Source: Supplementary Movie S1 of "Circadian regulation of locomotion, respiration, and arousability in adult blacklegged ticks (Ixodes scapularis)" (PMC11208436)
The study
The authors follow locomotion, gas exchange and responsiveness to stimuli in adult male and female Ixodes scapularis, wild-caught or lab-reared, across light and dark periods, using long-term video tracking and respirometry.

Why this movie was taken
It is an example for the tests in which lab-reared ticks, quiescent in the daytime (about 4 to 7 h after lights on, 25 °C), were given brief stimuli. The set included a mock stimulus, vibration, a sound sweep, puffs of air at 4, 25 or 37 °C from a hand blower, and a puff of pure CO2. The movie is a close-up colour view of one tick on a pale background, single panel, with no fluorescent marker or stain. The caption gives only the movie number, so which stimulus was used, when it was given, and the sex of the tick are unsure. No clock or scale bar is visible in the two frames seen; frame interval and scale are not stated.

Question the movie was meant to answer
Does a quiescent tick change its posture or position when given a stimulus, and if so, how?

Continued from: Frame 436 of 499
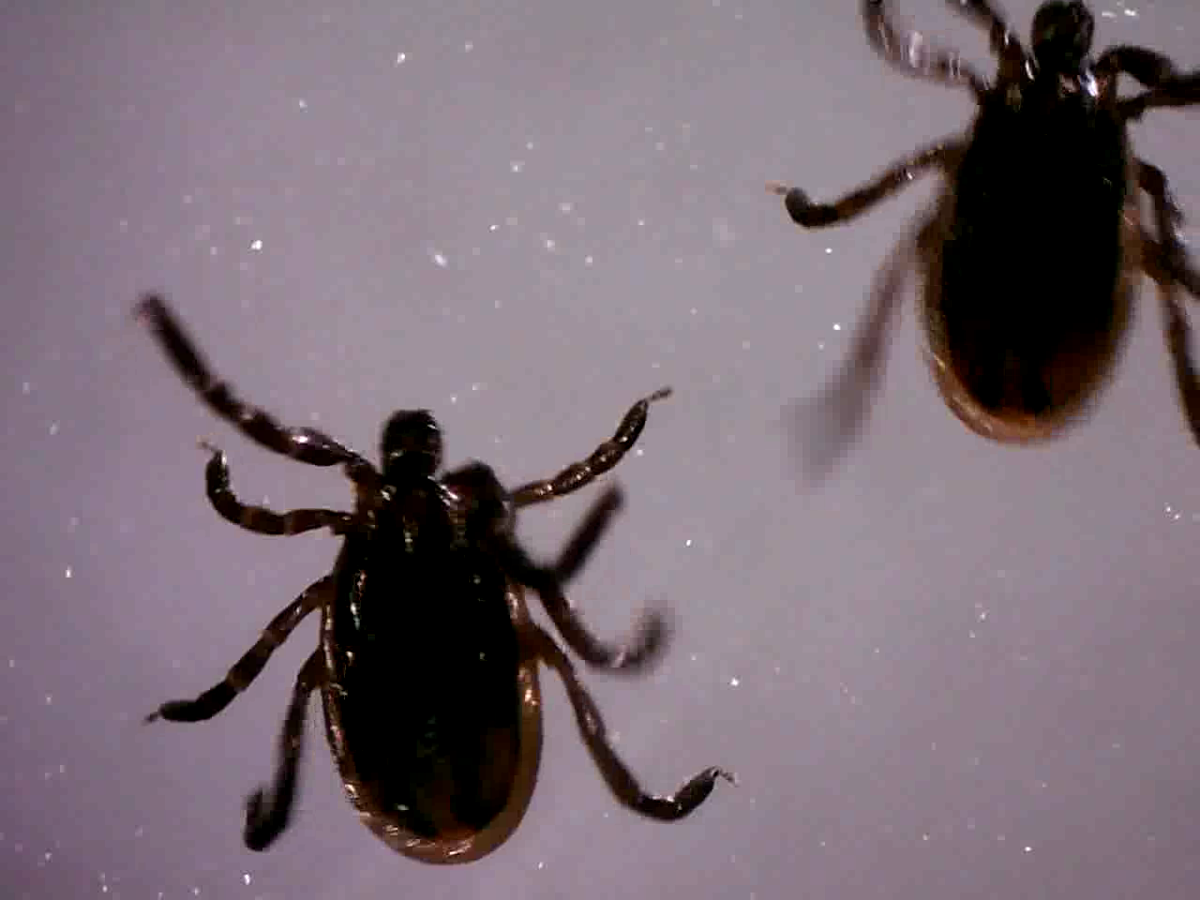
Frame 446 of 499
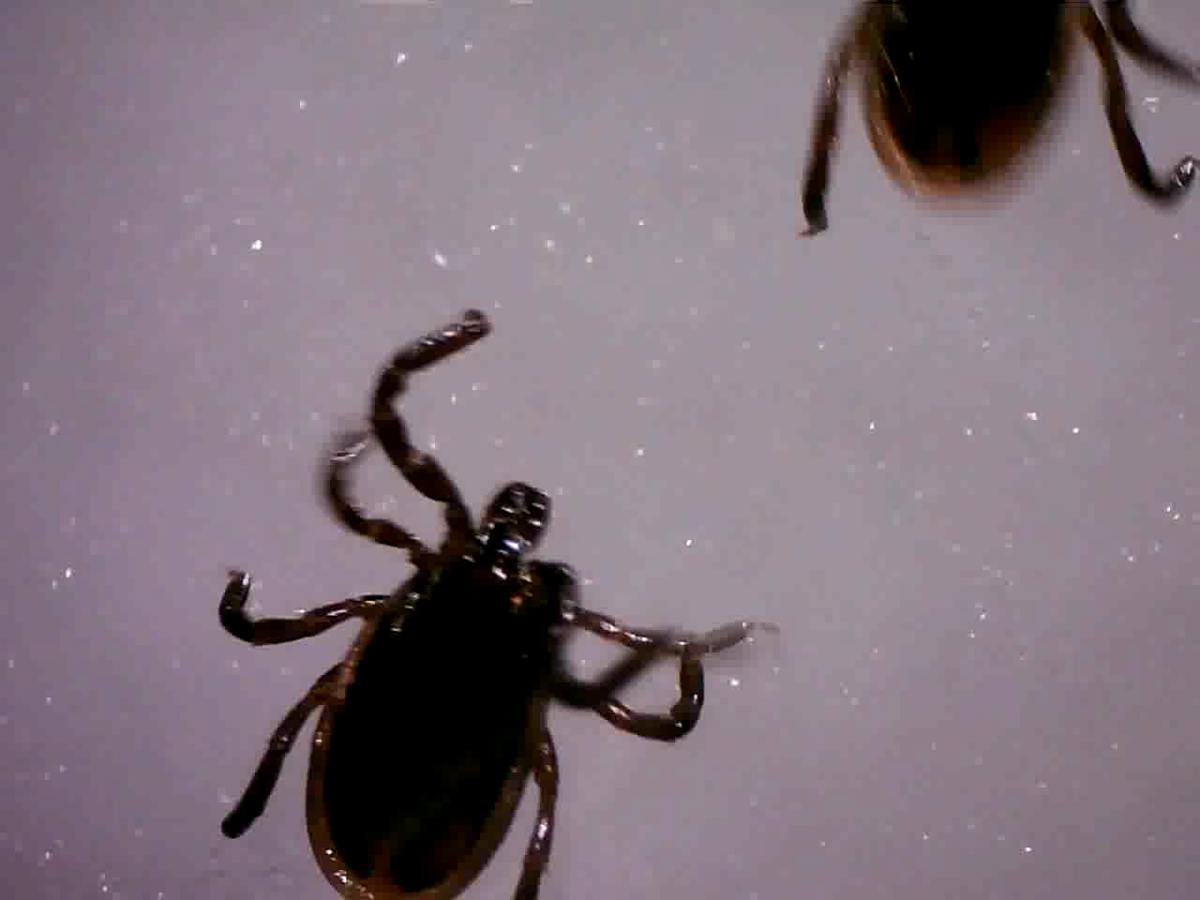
The first tick turns right faster again, by 25-30 degrees, while drawing its body rearward by roughly 15% of its length. Its right second and fourth legs and left third swing between frames 438 and 443, while the right third, left second and left fourth hold their tips. The diagonal gait set therefore survives, but the right legs swing backward and the left third forward, making the reversal of inner legs within a shared rhythm more likely. The left second leg lets go only around frame 444, once that set has largely landed.

The left foreleg sweeps from the side to ahead of the head, carrying its Haller's organ against open air or seeking a foothold.

The second tick advances about half a body length; its left third and right fourth swing together, again diagonally. The first turns partly toward it but backs away, so tracking remains possible and pursuit unsupported.

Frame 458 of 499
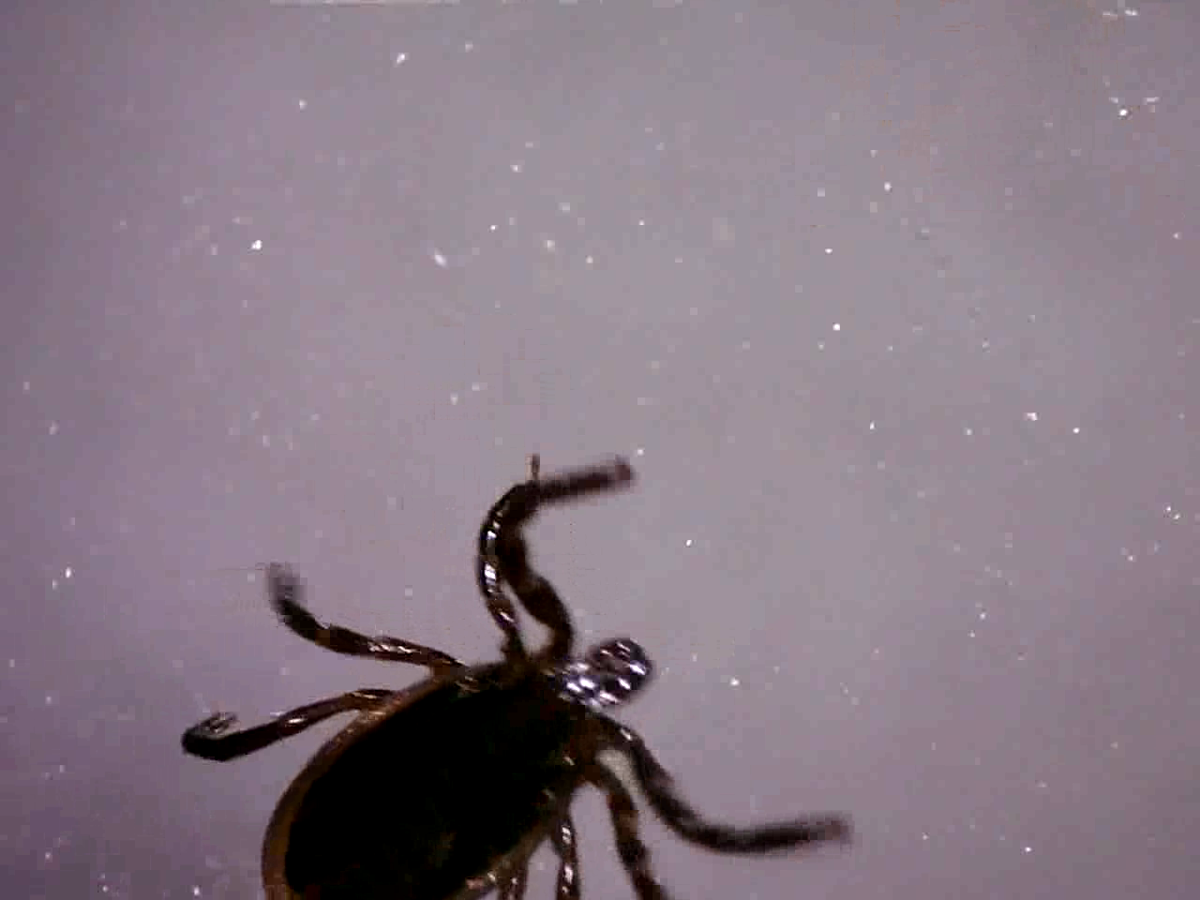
The first tick keeps turning right, about 35 degrees more, and draws its body rearward, again exchanging supports by diagonals. The left second and right third legs swing together, forward and backward respectively, and land by about frame 452. Only then does the right second lift and swing backward. The left fourth repeats the lag seen near frame 403, resetting between frames 454 and 456; the left third holds its tip until it settles, then begins lifting by frame 458. This repetition supports load-gated stepping, with swing direction reversed on the inner side. The left second straightens behind its planted tip as the body recedes, so it probably pushes.

The right foreleg, long folded, unfolds outward after frame 452, still blurred and probably raised. Both Haller's organs are again extended into open air, although the leg may be reaching for support.

The second tick walks out of view by frame 454. The first turns on past its line of departure, which weakens the tracking idea and fits independent search or withdrawal better.

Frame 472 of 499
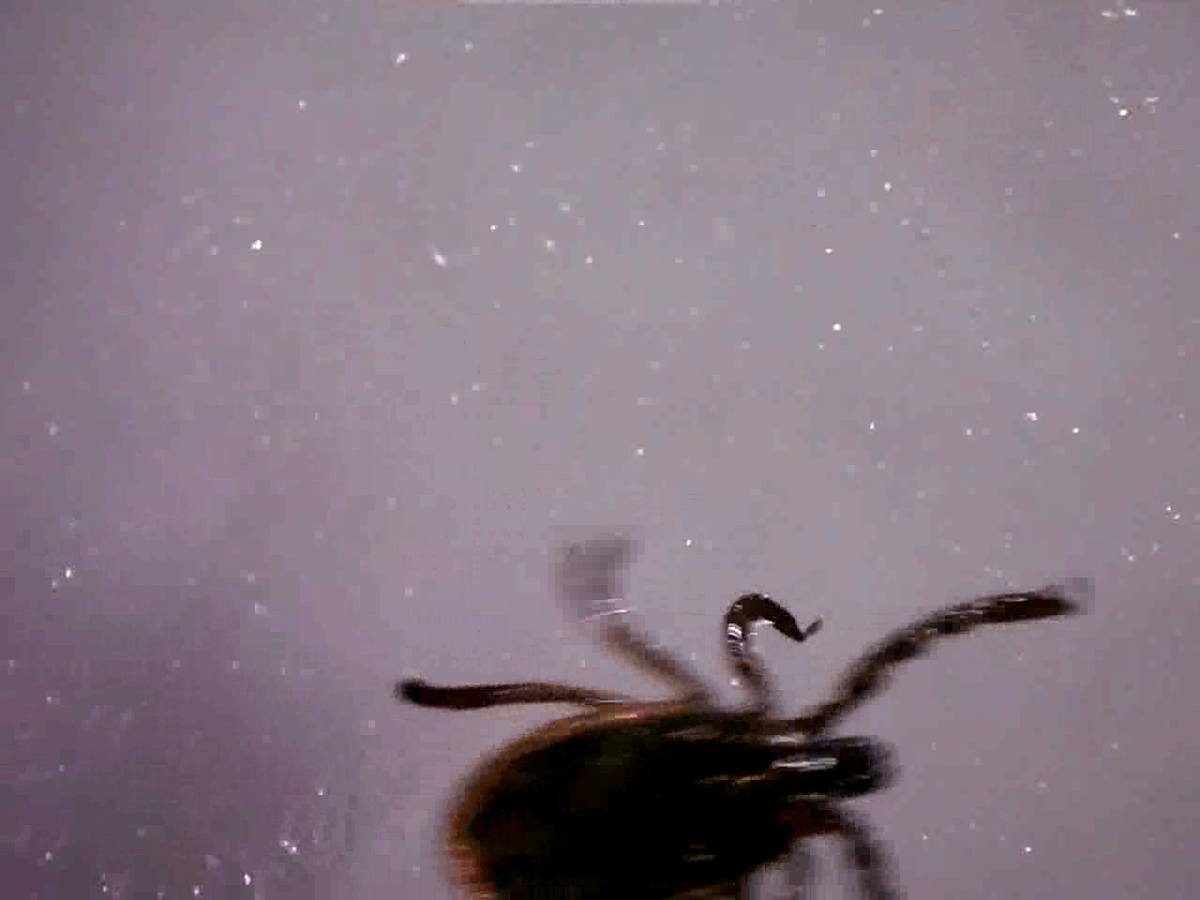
The tick ends its right turn and goes straight into forward walking. It rotates about 25 degrees, mostly before frame 467, then advances by roughly a quarter to a third of its length by frame 472, its fastest travel so far.

The left legs alternate through this change without a pause. The third swings forward and plants by frame 463, just as the second begins to lift. The second swings with the fourth, slightly later, and is down by frame 470, when the third lifts again. The same support handover serves outer-side turning and walking, so the synganglion probably keeps one rhythm and changes stroke direction or strength on the inner side. The right legs are now mostly out of view, so this switch and the diagonal pairing cannot be checked.

The left foreleg sweeps ahead of the head, and its tip then travels with the body rather than staying planted. It is therefore not bearing load, which supports its use as a feeler carrying Haller's organ in front. A diffuse dark patch meanwhile enters behind the tick, which heads away from it. An approaching object could be a further disturbance, but the turn began earlier and nothing shows that the tick detected it.

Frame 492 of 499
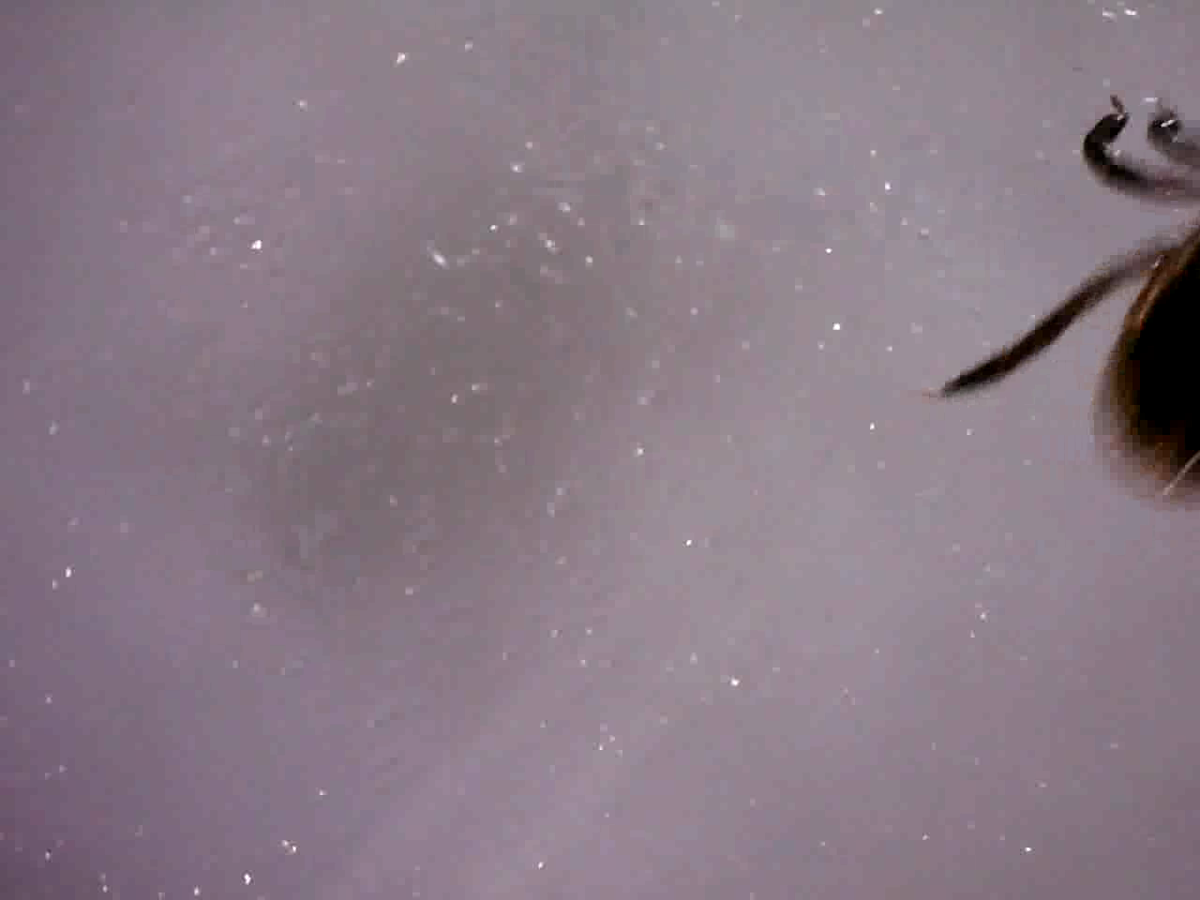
The tick leaves at a brisk walk while curving left about 40-50 degrees, travelling nearly two body lengths before most of it passes out of view. Quiescence has thus given way to sustained locomotion.

The right legs, visible again, restore the check on gait: the left second and right third swing forward together by frame 479, then the left third swings with the right fourth as these new footholds hold. The diagonal rhythm therefore persists at speed. The inner left legs still step forward, unlike in the pivots, so the synganglion probably steers here by adjusting stride size or direction, without reversing the swing. The left third lands by about frames 475, 485 and 492, suggesting a shorter cycle than before.

The left foreleg sweeps outward and travels with the body, still suited to sampling. The dark patch behind becomes a compact, elongated form somewhat larger than the tick and moves across the field at a walking pace. The tick itself stays fully dark, unlike under the first veil, so this is not a second puff of mist. It is probably a third tick, or its shadow, out of focus on another surface.

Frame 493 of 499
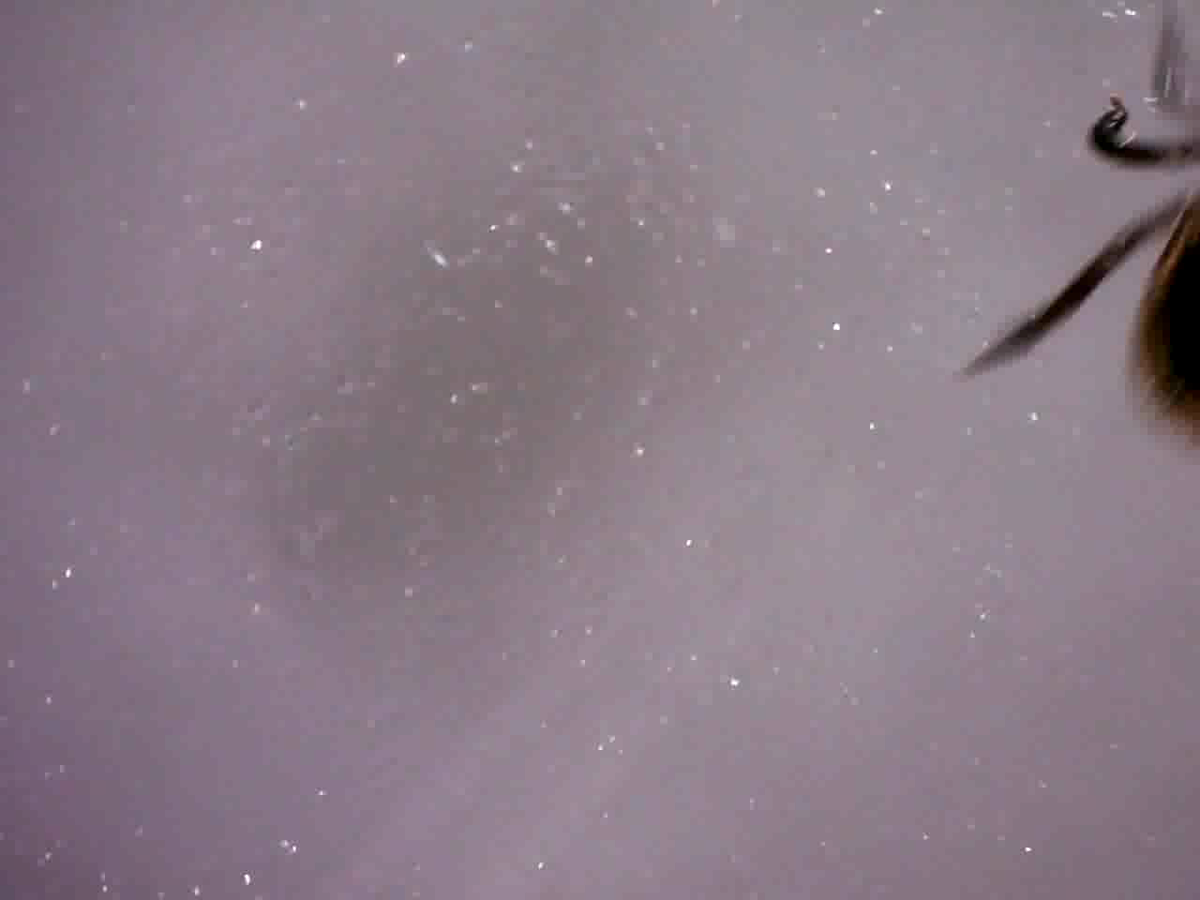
The tick keeps walking out of view, and its left side hands over support once more. The left third leg, just planted, keeps its curled end fixed while the body advances past it. The left fourth leg, sharp at frame 492, blurs and its tip moves forward by frame 493, so it is beginning to let go. Just ahead of the third leg, the left second, already slightly blurred, is probably now the streak visible there, swinging fast. Release of the second and fourth only after the third has landed, with the fourth slightly later, repeats the sequence seen at slower speed. This fits a synganglion rhythm that waits for load on the new foothold, although one frame cannot separate load feedback from fixed central timing.

The dark form behind, probably another tick out of focus, keeps its distance, and the walking tick shows no distinct response to it.

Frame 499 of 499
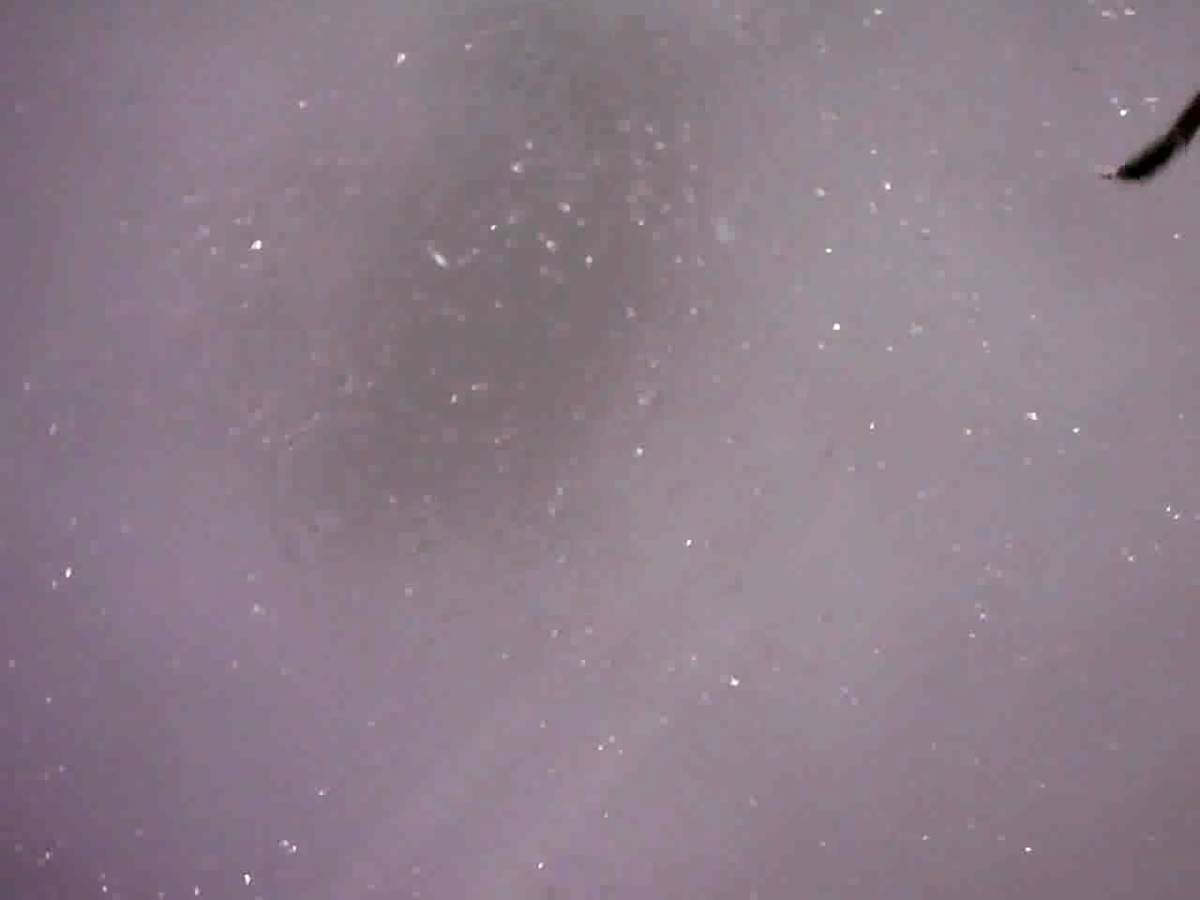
The tick walks out of view, its last visible steps showing how support passes from the left third leg to the fourth. The fourth swings rapidly forward through frame 495 and lands with a curled end by frame 496. Only then does the third let go, becoming a blur by frame 497. Each foot's tip stays in place while its curl opens as the body moves on, the fourth being nearly straight by frame 499. The gripping tip, probably claws and adhesive pad, thus anchors a leg that extends behind it, probably pushing with help from haemolymph pressure.

The dark form behind moves on slowly over stationary specks, as expected of another animal or its shadow out of focus.

Overall, the movie shows a quiescent tick unfolding its forelegs, sweeping them, pivoting and then walking away. The delay after the probable puff fits stimulus-triggered arousal, but this movie alone cannot identify the cue or exclude spontaneous waking.

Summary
A resting tick saves energy and water by holding its legs folded until a host cue rouses it. Sensory hairs and the forelegs' Haller's organs report to the synganglion, which drives the leg muscles; haemolymph pressure probably helps extend the joints. This tick, probably a male, stayed tucked and still through frame 69. From frame 70 to about 92 a veil, probably from a gas puff, came with a jolt of the whole scene and a passive-looking swing of the body by about 1 degree. The tick then kept its pose until its first legs began to creep around frame 147 and clearly unfolded by about frame 163. The forelegs then swept, and from about frame 262 planted legs twisted the body right, then left. Stepping began near frame 322, and forward walking grew over frames 373-403 with mostly diagonal leg pairs. The tick then pivoted right (about frames 403-467), partly while backing, as a second tick walked past, and finally walked out of view by frame 499. New footholds usually preceded release of neighbouring legs, suggesting a central rhythm gated by load feedback.

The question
The movie answers this partly. It clearly shows how a quiescent tick changes posture and position: still and folded (frames 1-69), forelegs unfolding (about 157-229), forelegs sweeping and body turning (229-322), stepping (322-389), then walking away (467-499). That a stimulus caused this is likely but not proven. The veil, the jolt and the lost fibre (from frame 70) suggest a puff, no active movement is seen before it, and the first legs crept about 75-80 frames after its onset and plainly opened after about 90. In the study's other movie a female opened her first legs about 85 frames after a similar veil, then turned and walked off, so the sequence repeats. Gas and vibration cannot be separated here, the puff's temperature and gas are unknown, and so is the delay in seconds. Two ticks without a mock control cannot exclude spontaneous waking, nor show how often ticks respond.

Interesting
1. The forelegs woke first, well before the hind legs stepped (frames 157-322), and they also opened first in the female of the other movie. The tick may sample the air before paying the cost of walking. The order is clear, the purpose a guess. Test it by removing or covering Haller's organs and comparing delay and order across CO2, warm and mock puffs.

2. During tight pivots the inner legs swung backward within a largely diagonal rhythm (frames 359-372, 416-458), but stepped forward during the curved walk (frame 492). The synganglion may keep one rhythm and change stroke direction on one side. I am moderately sure of the pattern, less of its control. Test it with high-speed leg tracking, muscle recordings and altered loading of single legs.

3. A second tick crossed already walking (frames 403-454), and a compact, moving dark form, probably a third tick out of focus, followed (about frames 456-499). The first turned partly toward the second, but backed away and turned on past its line of departure. All may have been roused by one stimulus, or one tick may have disturbed another; I cannot tell. Compare solitary and grouped ticks, with and without puffs.

